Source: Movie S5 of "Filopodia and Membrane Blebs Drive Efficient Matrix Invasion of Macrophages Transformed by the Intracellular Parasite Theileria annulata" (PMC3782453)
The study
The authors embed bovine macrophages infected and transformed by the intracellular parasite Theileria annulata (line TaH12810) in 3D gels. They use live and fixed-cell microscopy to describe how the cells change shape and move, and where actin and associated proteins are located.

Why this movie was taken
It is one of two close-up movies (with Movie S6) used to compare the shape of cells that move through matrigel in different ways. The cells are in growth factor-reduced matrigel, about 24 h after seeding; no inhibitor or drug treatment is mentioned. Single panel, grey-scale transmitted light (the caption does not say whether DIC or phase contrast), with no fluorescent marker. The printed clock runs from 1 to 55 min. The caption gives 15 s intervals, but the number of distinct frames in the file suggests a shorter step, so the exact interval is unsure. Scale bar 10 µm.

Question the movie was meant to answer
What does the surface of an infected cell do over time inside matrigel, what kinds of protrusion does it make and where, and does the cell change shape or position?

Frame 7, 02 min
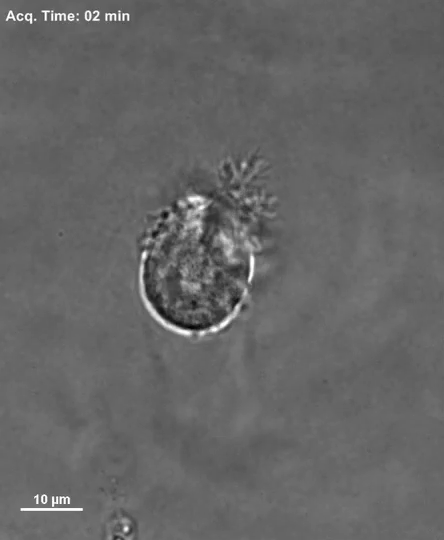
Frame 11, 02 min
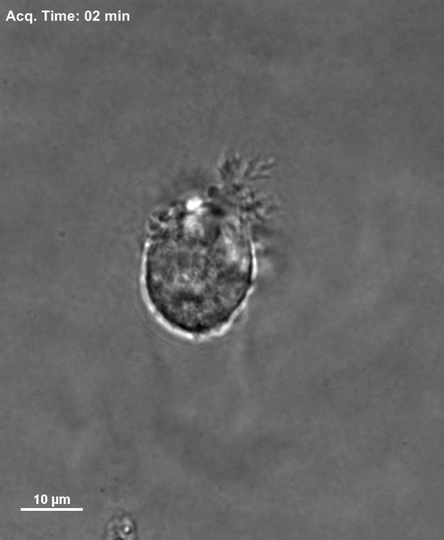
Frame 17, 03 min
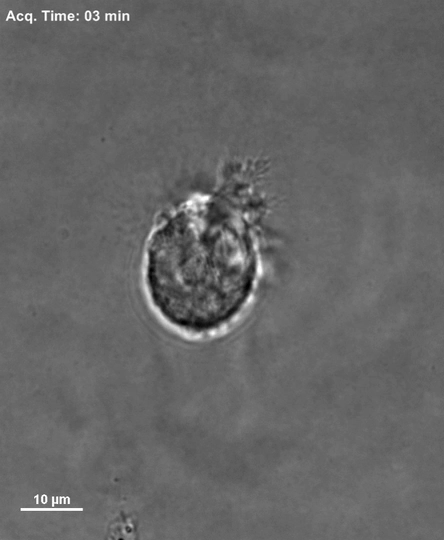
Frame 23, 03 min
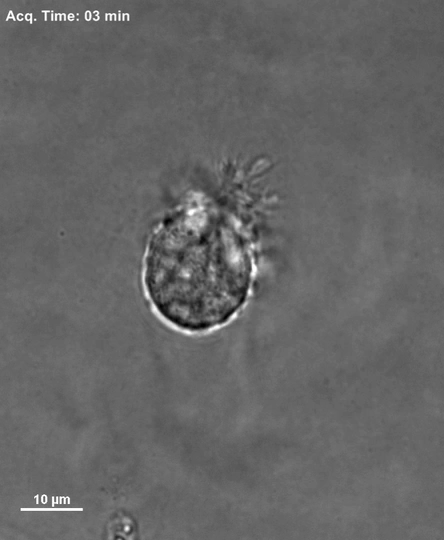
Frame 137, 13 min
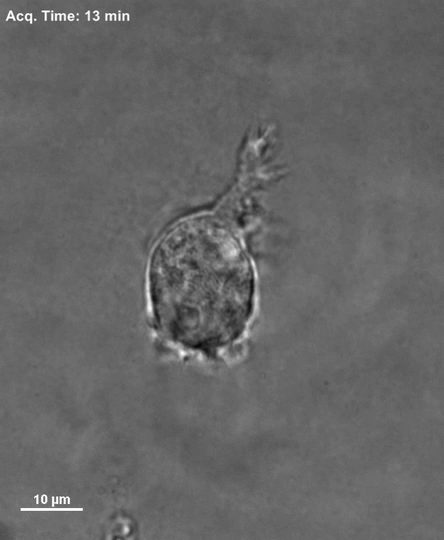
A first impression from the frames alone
Body flows backward through a bleb-like lobe while the tuft tip advances the other way. Seen in frames: the tuft tip is already reaching deeper at 6-7 min. At 8-9 min a clear lobe swells at the rear and fills with granular cytoplasm, the rear settles about 4 µm back, and the tip keeps advancing until a stalk about 15 µm long joins them. Established knowledge: blebs can be stabilised and filled with cytoplasm. Inference: two protrusion machines work at opposite poles at once, and the anchored tuft tethers a body that is being pushed away. The tip seems to advance before the lobe appears, so backward flow cannot be the only cause of the stalk. This is one event in one cell.

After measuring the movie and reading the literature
Tunnelling cell swells backward while its front reaches on
Once, in one parasite-infected macrophage, the rear swelled about 5 µm backward into the cell's own empty tunnel through a bleb-like lobe while its front tuft reached about 4 µm deeper into the gel, and both ends then pulled back within about ten minutes.

This rests on one event in one cell, with no marker for membrane, actin or myosin. The other four movies opened do not repeat the whole event in sampled frames.

A Theileria-infected macrophage sits in the tunnel it has made in matrigel, a filopodial tuft in the gel ahead and empty tunnel behind. Between 7.5 and 18 min both ends change. Focus cycles every 1.9 min, which could fake edge movement, so only frames in the same plane were compared.

The event is real. The rear moves back 5.1-5.5 µm, is furthest back at about 10-11.5 min, and is home by 15-16 min. The tuft tip moves forward about 4-5 µm and is back by about 18 min. Two focal planes agree and the background barely moves.

The rear change looks like a bleb. It begins on the right shoulder as a clear pocket with the old rim still visible inside, runs along the rear in under two minutes and fills with granules. The body does not slide as a unit: its front edge moves 1-1.6 µm and a front organelle hardly moves. The cell lengthens into its tunnel. Cortex detachment is inferred, not shown.

The first reader's order of events did not hold up. At 6-7 min the tip is within baseline scatter; the lobe signal rises at 7.25-7.5 min and the tip signal at 7.5-7.75 min, although a slight earlier creep of the tip signal cannot be excluded. Near-simultaneous onset, and bare rounded bulges at the tuft tip, would suit one rise in pressure pushing at both ends. Against that, the tip is still out when the rear is home, so two separate machines remain possible.

A failed reversal is the likeliest account, at about even odds. The paper states that tunnelling cells run both ways. Movie S3 has three noted passages where a lobe faces the tunnel before the cell moves that way, but moves without a lobe also occur, some knobs are tails, and five-minute sampling cannot settle it. The S5 cell never swaps ends, so an ordinary shape fluctuation is not excluded.

Fig. S1, the only figure made from this movie, prints the moment without comment. Cells whose two ends extend and retract in phase without net gain are known, and earlier work on this line describes blebs at the leading edge. What is left as new is the pairing of a rear bleb with an extending tuft in a tunnel, and the untested idea that the tuft decides whether a reversal completes.

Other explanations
1. Two independent machines (actin tip, bleb rear), the reader's inference. FOR: filopodia on the tip; tip outlasts the rear by about 2 min. AGAINST: co-onset in the one event, bulges at the tip. Not separable without markers. 35%.

2. The tuft pushes the body off and the stalk is drawn out. FOR: front body edge does move back 1-1.6 µm. AGAINST: tip itself moves 4-5 µm forward; rear moves far more than the front edge. 10%.

3. Focus or rotation into plane. FOR: focus truly cycles, and an out-of-focus bulge sits on the right flank beforehand, so the lobe may begin out of plane. AGAINST: both planes agree through several cycles and the rear returns smoothly. 7% for the whole event.

4. Stage drift. AGAINST: background fixed, ends move oppositely. Below 2%.

5. Volume gain. FOR: projected area with halo rises roughly 20%. AGAINST: left side narrows about 1 µm; halo inflates area. 10-15%, not excluded.

6. Ordinary shape fluctuation with no reversal begun. FOR: cell never swaps ends. AGAINST: only one such excursion in 55 min, directed along the tunnel. 30%.

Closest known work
NEAREST OPENED: PMC3782453 (source): same cell, bidirectional tunnelling, front tuft; left over is the rear lobe opposed to an extending tuft and its order in time.

PMC9395190 (passages opened): cells in 3D matrix with protrusion-retraction cycles at both ends; in-phase ends give no net movement. Same: both ends extend and withdraw without gain. Differs: periodic, mostly mesenchymal cells, no rear bleb.

PMC2987823 (passages opened): same line (H7), ROCK-dependent blebs polarised to the leading edge in collagen and matrigel, lasting 30-120 s on 2D/collagen. Differs: not at the rear, not minutes long.

PMC5800805 (passages opened): Dictyostelium combines pseudopods and blebs; not at opposite poles in a tunnel.

NOT OPENED, abstracts only: PMC4598863 (Dictyostelium rear cortex impedes unproductive blebs), PMC8595366 (multi-step neutrophil reversal in channels), PMC4328143 (contractility fluctuations trigger stable blebs).

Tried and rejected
Mask segmentation: halo inflates area, not used for volume. Polar outer-radius traces: saturate at 18 µm and pick up the tuft side. Automatic front- and right-edge tracking unstable in H plane. Optical flow: noisy at the front, with some backward flow in a baseline step; used for sign only. Reader's 'tip leads' tested in matched planes and not supported. Attempt to use S3 as a repeat: not decisive (sampling, tails). Seven searches found no opposed rear bleb and front tuft in a tunnelling cell; this does not prove absence.

